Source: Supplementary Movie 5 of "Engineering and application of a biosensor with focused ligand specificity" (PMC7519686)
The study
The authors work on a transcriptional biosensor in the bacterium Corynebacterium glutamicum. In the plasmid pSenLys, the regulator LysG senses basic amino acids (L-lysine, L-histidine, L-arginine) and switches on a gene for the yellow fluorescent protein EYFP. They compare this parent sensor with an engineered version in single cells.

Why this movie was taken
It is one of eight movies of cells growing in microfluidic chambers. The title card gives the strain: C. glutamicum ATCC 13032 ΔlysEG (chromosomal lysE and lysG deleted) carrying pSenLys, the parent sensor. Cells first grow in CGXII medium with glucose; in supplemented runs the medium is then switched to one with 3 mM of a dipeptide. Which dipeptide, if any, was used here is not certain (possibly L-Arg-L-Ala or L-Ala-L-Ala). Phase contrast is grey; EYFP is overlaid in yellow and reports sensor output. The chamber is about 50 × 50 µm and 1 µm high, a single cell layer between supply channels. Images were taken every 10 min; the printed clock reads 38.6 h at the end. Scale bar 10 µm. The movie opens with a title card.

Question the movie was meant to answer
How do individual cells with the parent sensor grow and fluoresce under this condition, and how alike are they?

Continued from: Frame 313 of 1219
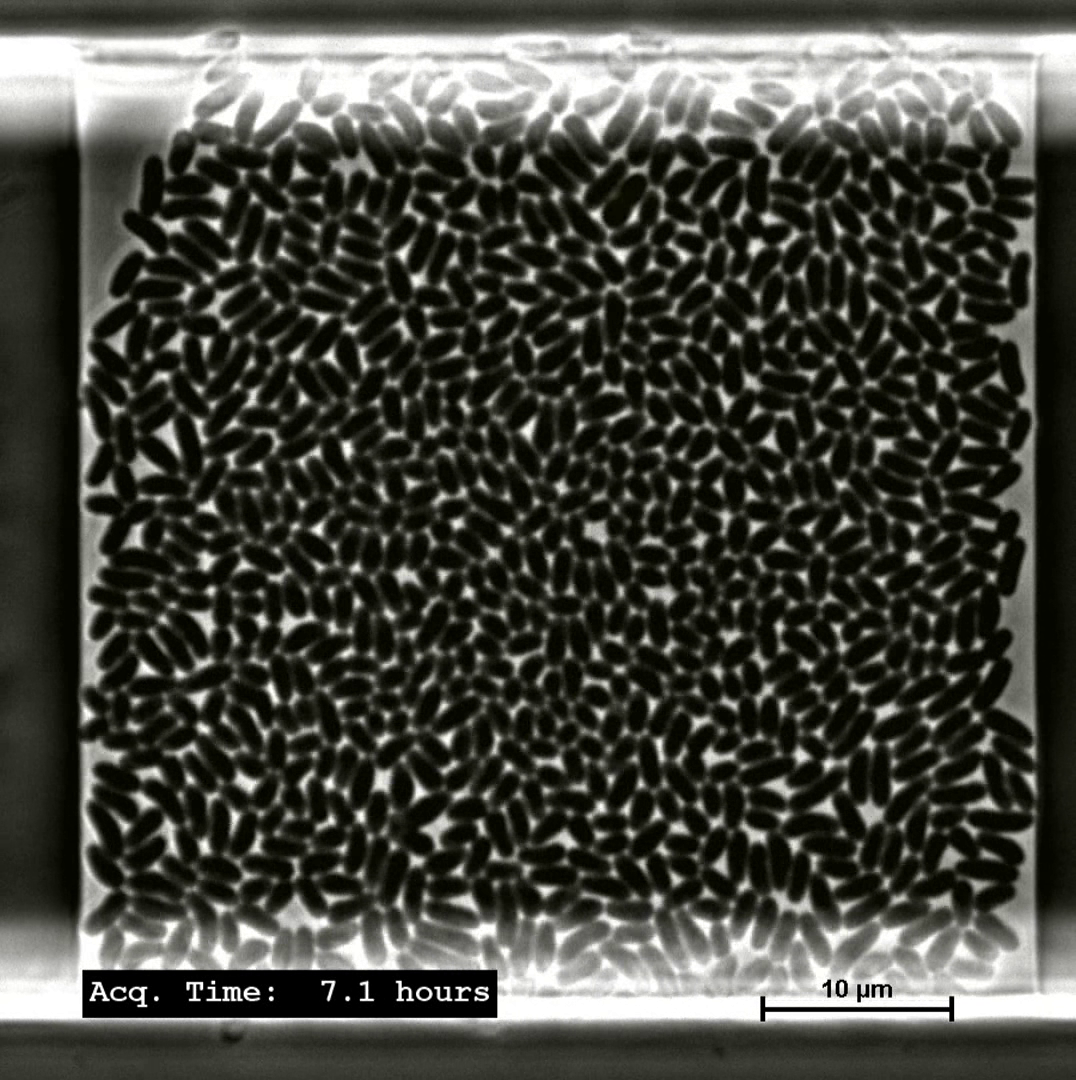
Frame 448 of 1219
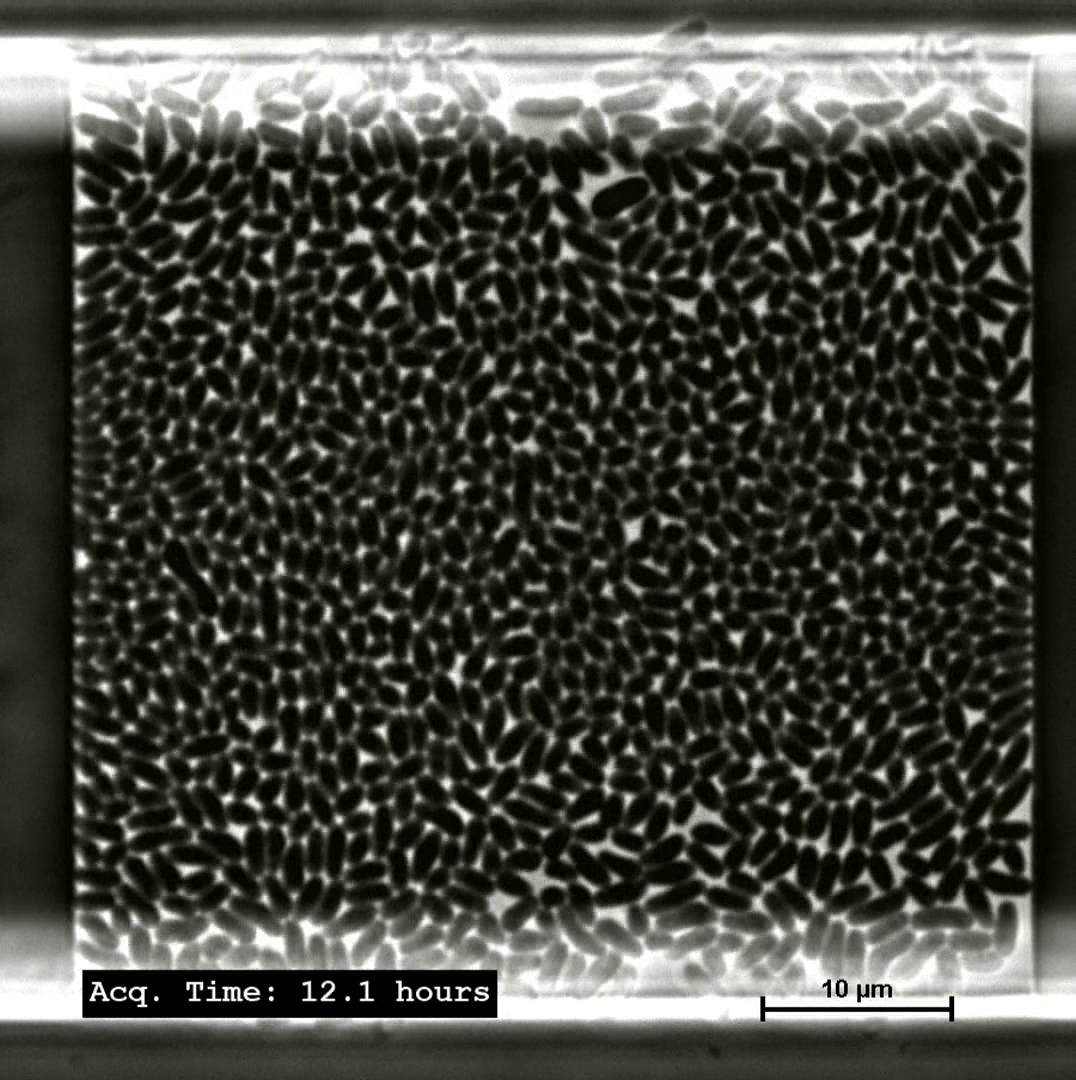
The population has filled its chamber, and the zone of small cells has spread outward. The last corner closes by about 8.8 h. By 12.1 h short ovals reach both closed side walls midway between the channels, where cells were still 2 to 3 µm rods at 7.1 h, and longer rods are mostly confined to bands roughly 10 µm deep beside the channels. Cell size therefore follows distance from the supply, which strengthens the case for consumption outpacing diffusion; the open side strips had probably carried fresh medium inward until cells plugged them.

Deep in the layer, one long cell near a side wall barely moves from about 10.5 to 12.1 h and stays visibly waisted without separating, suggesting slow interior growth or a division delay. Near one channel, an unusually wide cell, about 3 by 1.6 µm, persists among normal rods, perhaps from a local division defect.

Neither of these cells, nor any other, shows clear EYFP, so slowed growth and reduced dilution have not revealed hidden LysG output.

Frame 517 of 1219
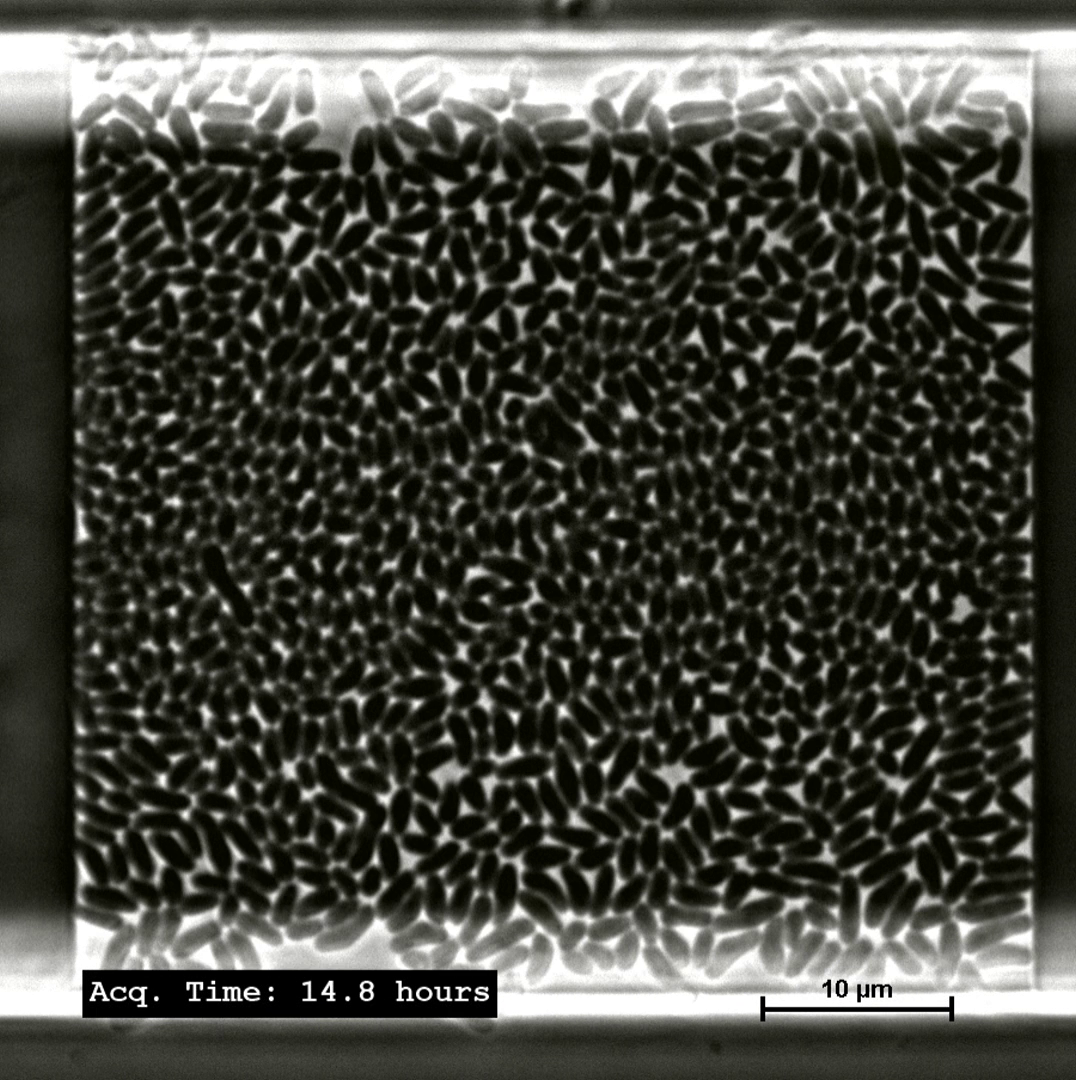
The population has reached a turnover state: cells near the two supply channels keep growing and are pushed out, while those midway between barely move. The layer stays full and the bands of 2 to 3 µm rods remain about 10 µm deep, so the size gradient, and probably the balance of supply and consumption behind it, has roughly settled. Near the channels, neighbours are reshuffled within 20 to 40 min, and gaps at the mouths open and refill.

The two odd cells show the contrast. The wide cell near a channel cannot be found after about 13 h, probably expelled by growth behind it, though lysis cannot be excluded. The long cell in the interior shifts by only about 2 µm and is still undivided at 14.8 h, over 4 h after it was first noted and at least twice the early doubling time. Its division is strongly delayed, but ovals around it rule out a general block to septation.

No cell shows clear EYFP, so LysG output stays uniformly low across fast and slow zones.

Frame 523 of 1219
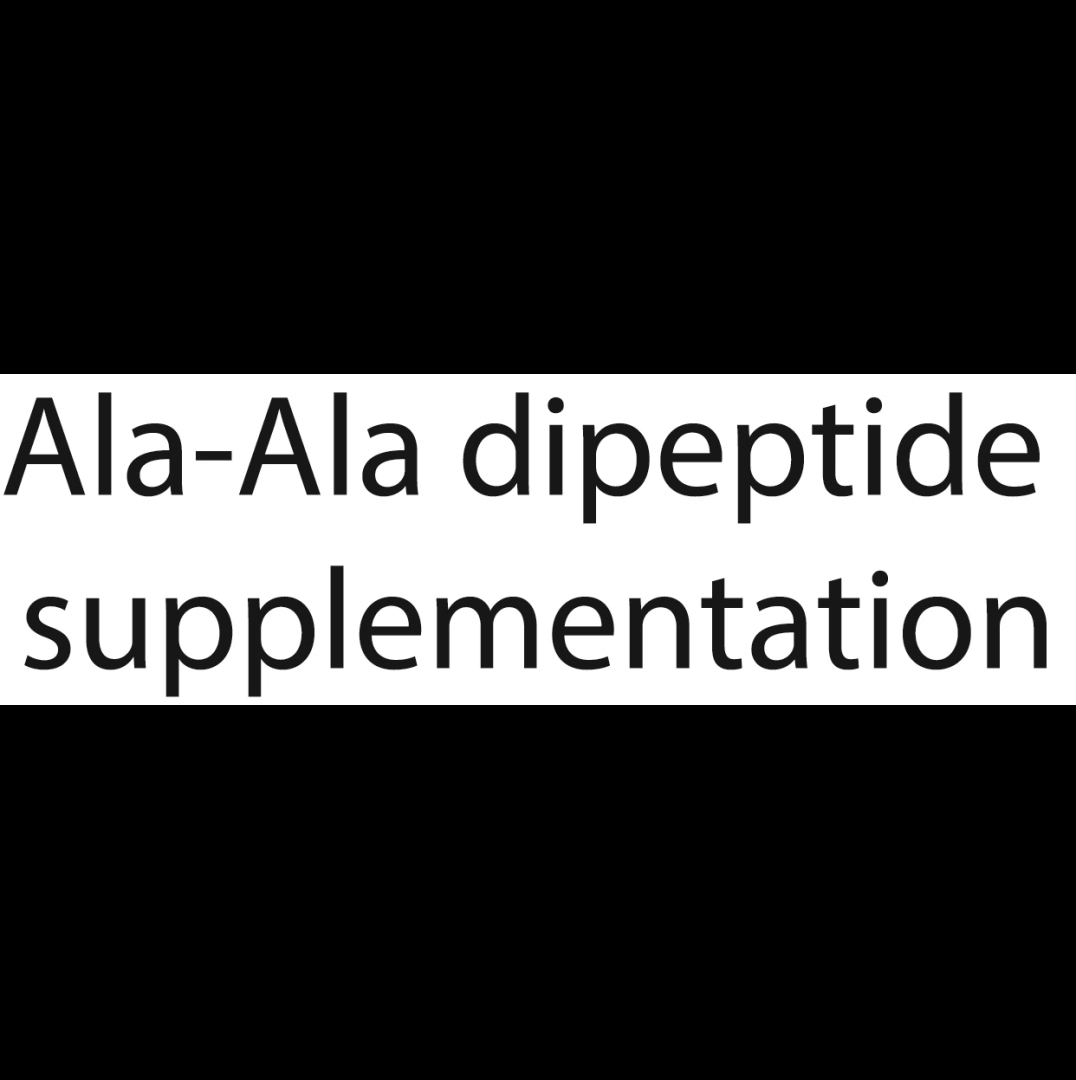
The bacteria are now to be given L-Ala-L-Ala, at 3 mM according to the background. This settles the uncertain dipeptide and makes the run a control for LysG specificity: cells should face dipeptide import and hydrolysis without being handed a basic amino acid. Peptidases would probably release two alanines, which can enter protein or be converted to pyruvate, and alanine is not among the effectors LysG is known to sense.

If the sensor is selective, EYFP should stay dark. A rise could still come indirectly, for instance if altered growth or extra pyruvate, a lysine precursor, raised basic amino acid pools. Any direct effect should probably appear first in the fast-growing rods beside the channels, since the dipeptide must diffuse inward past consuming cells.

No cells are visible here, so their response is untested. The last view, at 14.8 h, showed a full, dark layer, which is the baseline for comparison.

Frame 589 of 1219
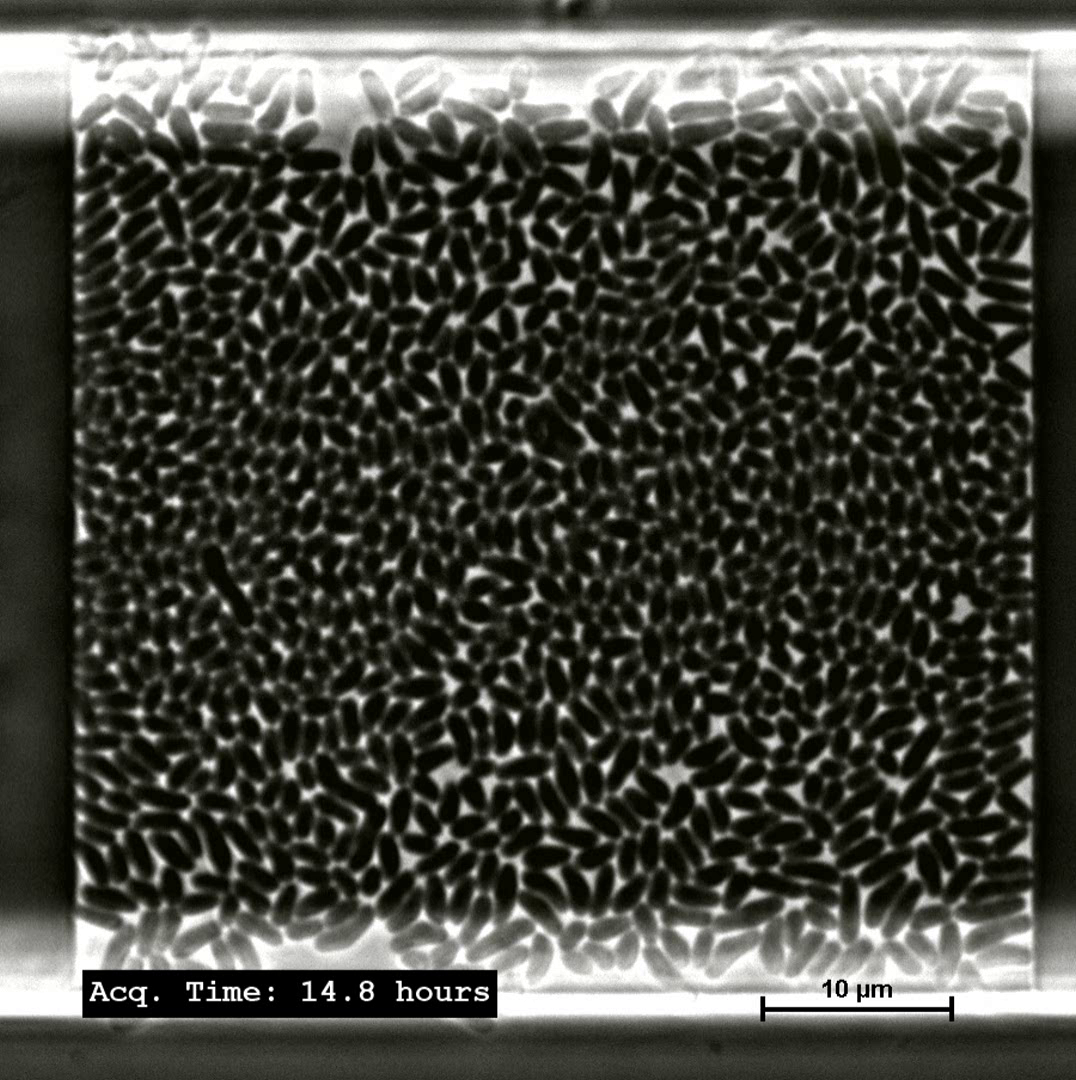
The bacteria are at the moment of the medium switch, not yet in a visible response: the clock again reads 14.8 h, so almost no biological time has passed since the last view. This dark, full layer is therefore the starting point for judging Ala-Ala. The dipeptide would first have to arrive through the channels, diffuse past the outer cells, be imported and be cleaved.

The supply gradient is intact, with 2 to 3 µm rods near both channels and 1 to 1.5 µm ovals midway between them. The delayed long cell, about 4 to 5 µm, remains waisted and undivided among those ovals. Another irregular, blurred dark body lies in the interior above the midline, perhaps a misshapen cell or overlapping cells.

No cell exceeds background EYFP; the faint tint also covers the cell-free walls, so it is not LysG output. With both fast and slow zones dark, any later rise can be located by its distance from the medium supply.

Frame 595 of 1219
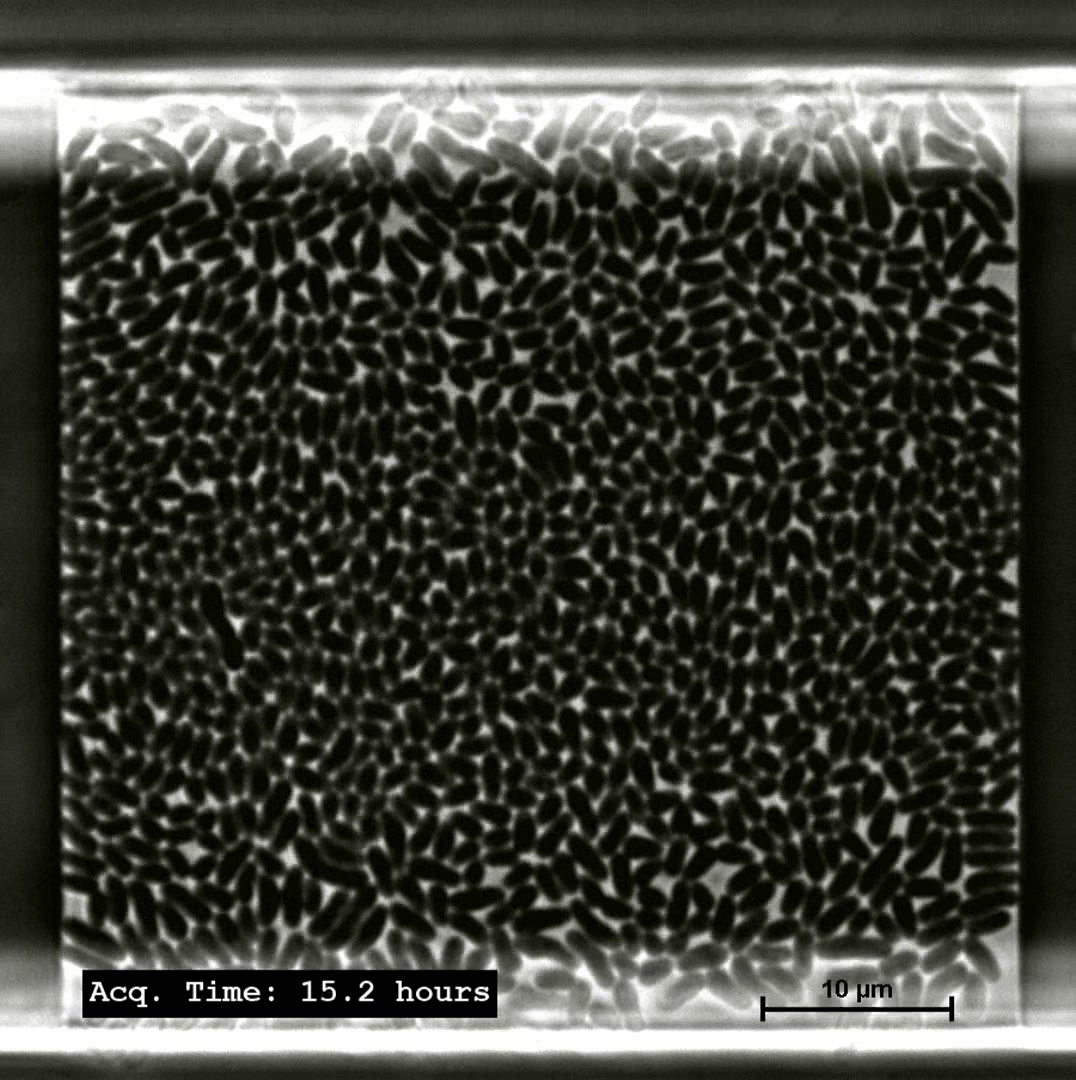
The cells show no sensor response during the first 0.4 h after the switch to Ala-Ala. EYFP stays at background both in the rods beside the channels, which should meet the dipeptide first, and in the interior ovals. This agrees with LysG not sensing alanine, but it is too early to be conclusive: import, cleavage, transcription and EYFP maturation could together take this long or longer.

Growth continues through the change of medium. Rods at the channel mouths are reshuffled, and earlier gaps there have closed while others have opened, so turnover goes on without an obvious shock. Some interior ovals look slightly larger and better separated, but a focus change could explain that, so I would not yet credit it to extra nutrient.

The delayed long cell keeps its place relative to its neighbours, with a clearer waist but no separation. The irregular interior body now looks more like adjacent elongated cells, which favours overlap over one misshapen cell.

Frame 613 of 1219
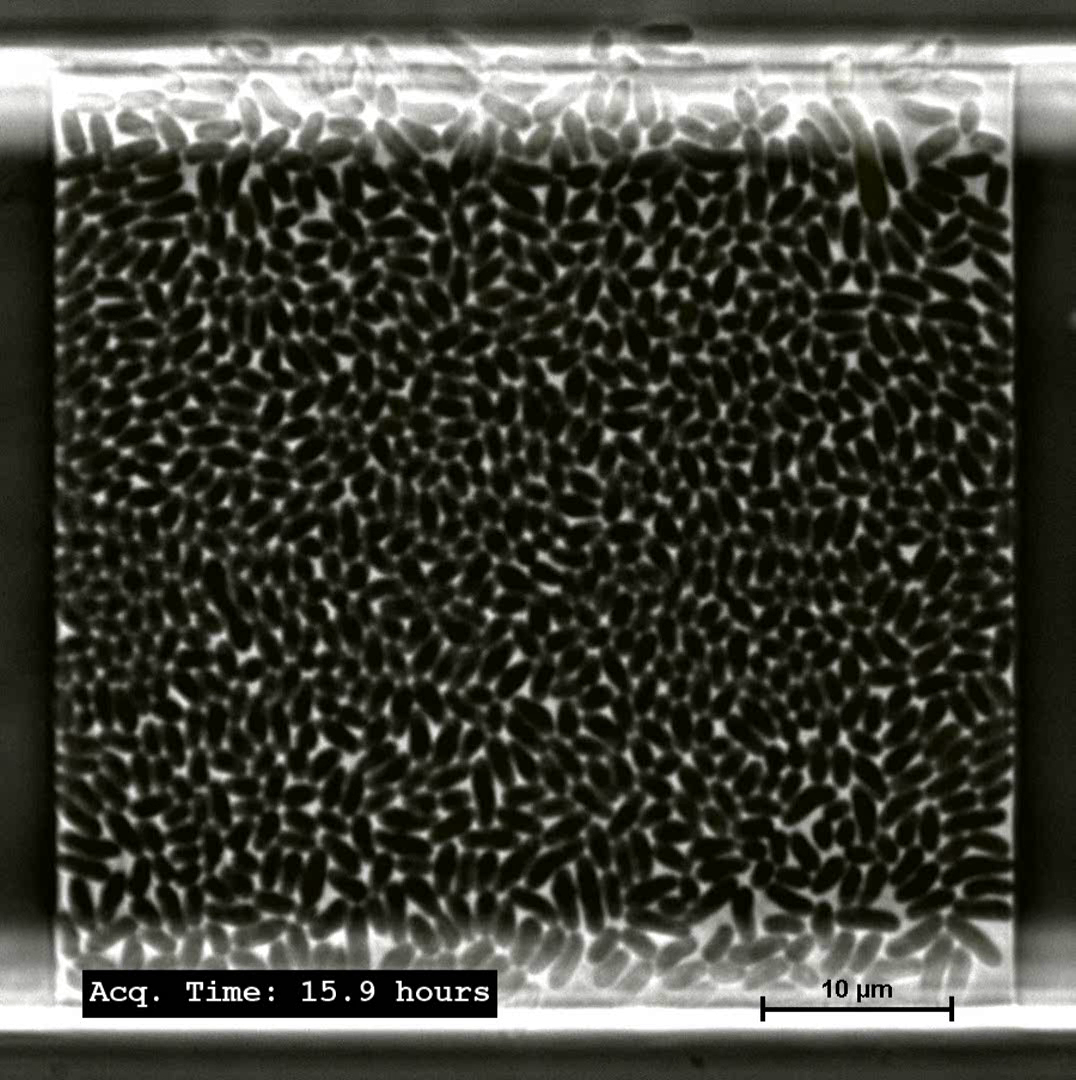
Cells deep in the layer begin to lengthen about an hour after the switch to Ala-Ala. The median interior cell goes from about 1.5 µm before the switch to about 1.65 µm at 15.9 h, and the share longer than 2 µm roughly doubles, while rods beside the channels change little. A real size change, still rising, now makes a focus change a weaker explanation for the larger interior cells I noted earlier. Cleaved dipeptide may add usable alanine, carbon or nitrogen, but fresh medium or altered flow at the switch could do the same. The delayed long cell stays waisted and apparently undivided among the ovals.

One large, elongated cell beside a channel has a faint EYFP-like tint, first hinted at about 15.6 h. The rest of the layer sits only marginally above its level at 15.6 h, and the cell-free walls rise by about as much, so this cannot yet be called sensor output. Since alanine is not a known LysG effector, a true rise would point to a larger basic amino acid pool, weak activation or cell-specific promoter noise.

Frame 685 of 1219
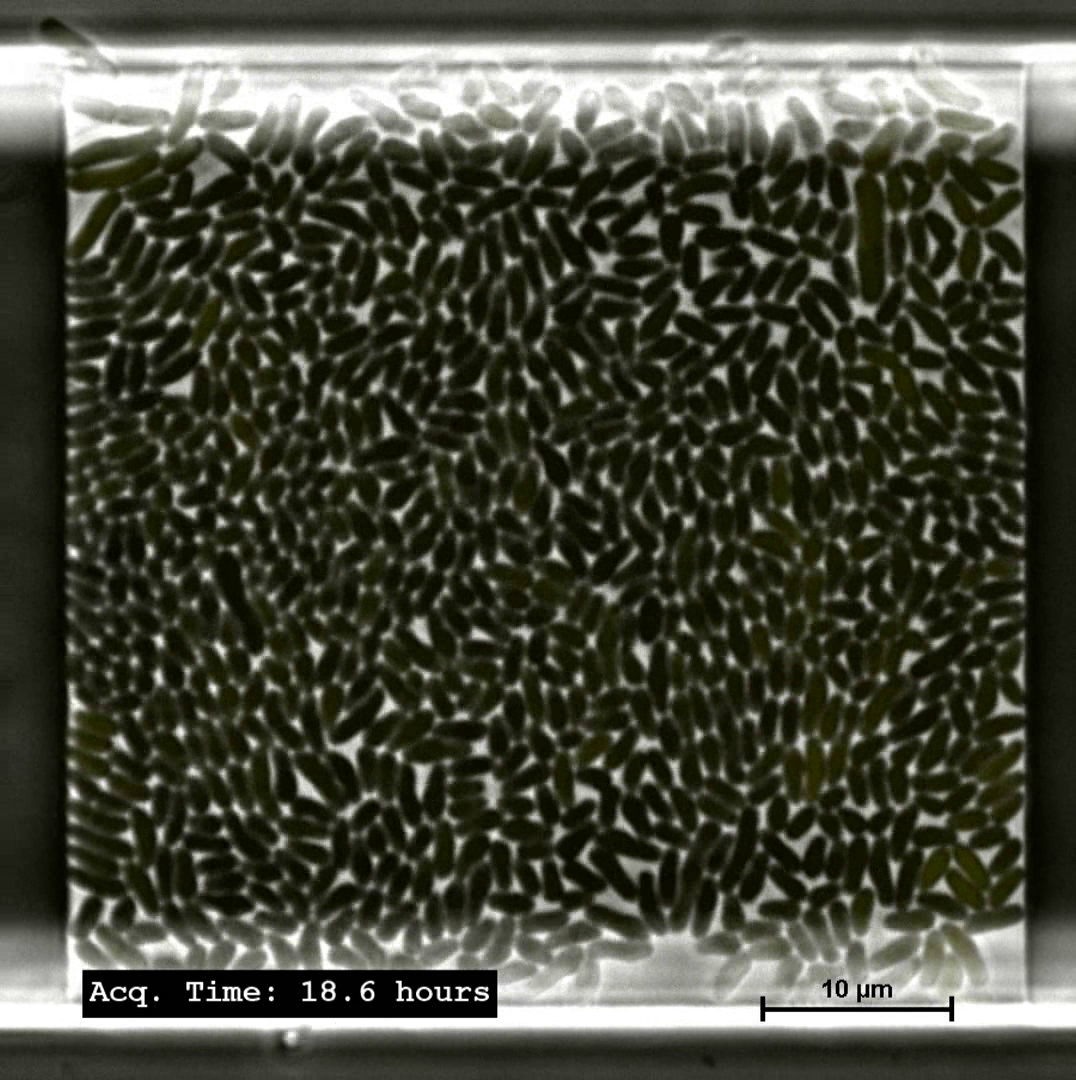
Nearly all cells switch on a low level of EYFP within about four hours of receiving Ala-Ala. The signal climbs from about 16 h, exceeds the pre-switch range in almost every cell by 16.9 h and levels off near 18.6 h at about twice the earlier reading, most of which was background. The walls level off early, so the later rise belongs to the cells. It does not begin at the channels; interior cells end slightly above those beside the mouths, as expected if slower growth dilutes EYFP less.

On this common rise sit a few stronger cells. The candidate beside the channel brightens while lengthening from roughly 5 to 7 µm without visible division, and small neighbouring groups, especially near the side walls, stand out, suggesting shared ancestry or local conditions. The waisted interior cell stays among the dimmest, so delayed division alone does not raise output.

Interior cells lengthen to a median near 1.9 µm by 17.3 h, so growth there has improved. Faster growth should dilute EYFP, so its rise implies extra synthesis. Alanine is not a known LysG effector; Ala-Ala metabolism may raise basic amino acid pools, which cells lacking LysE cannot readily export, or alanine may activate LysG weakly.

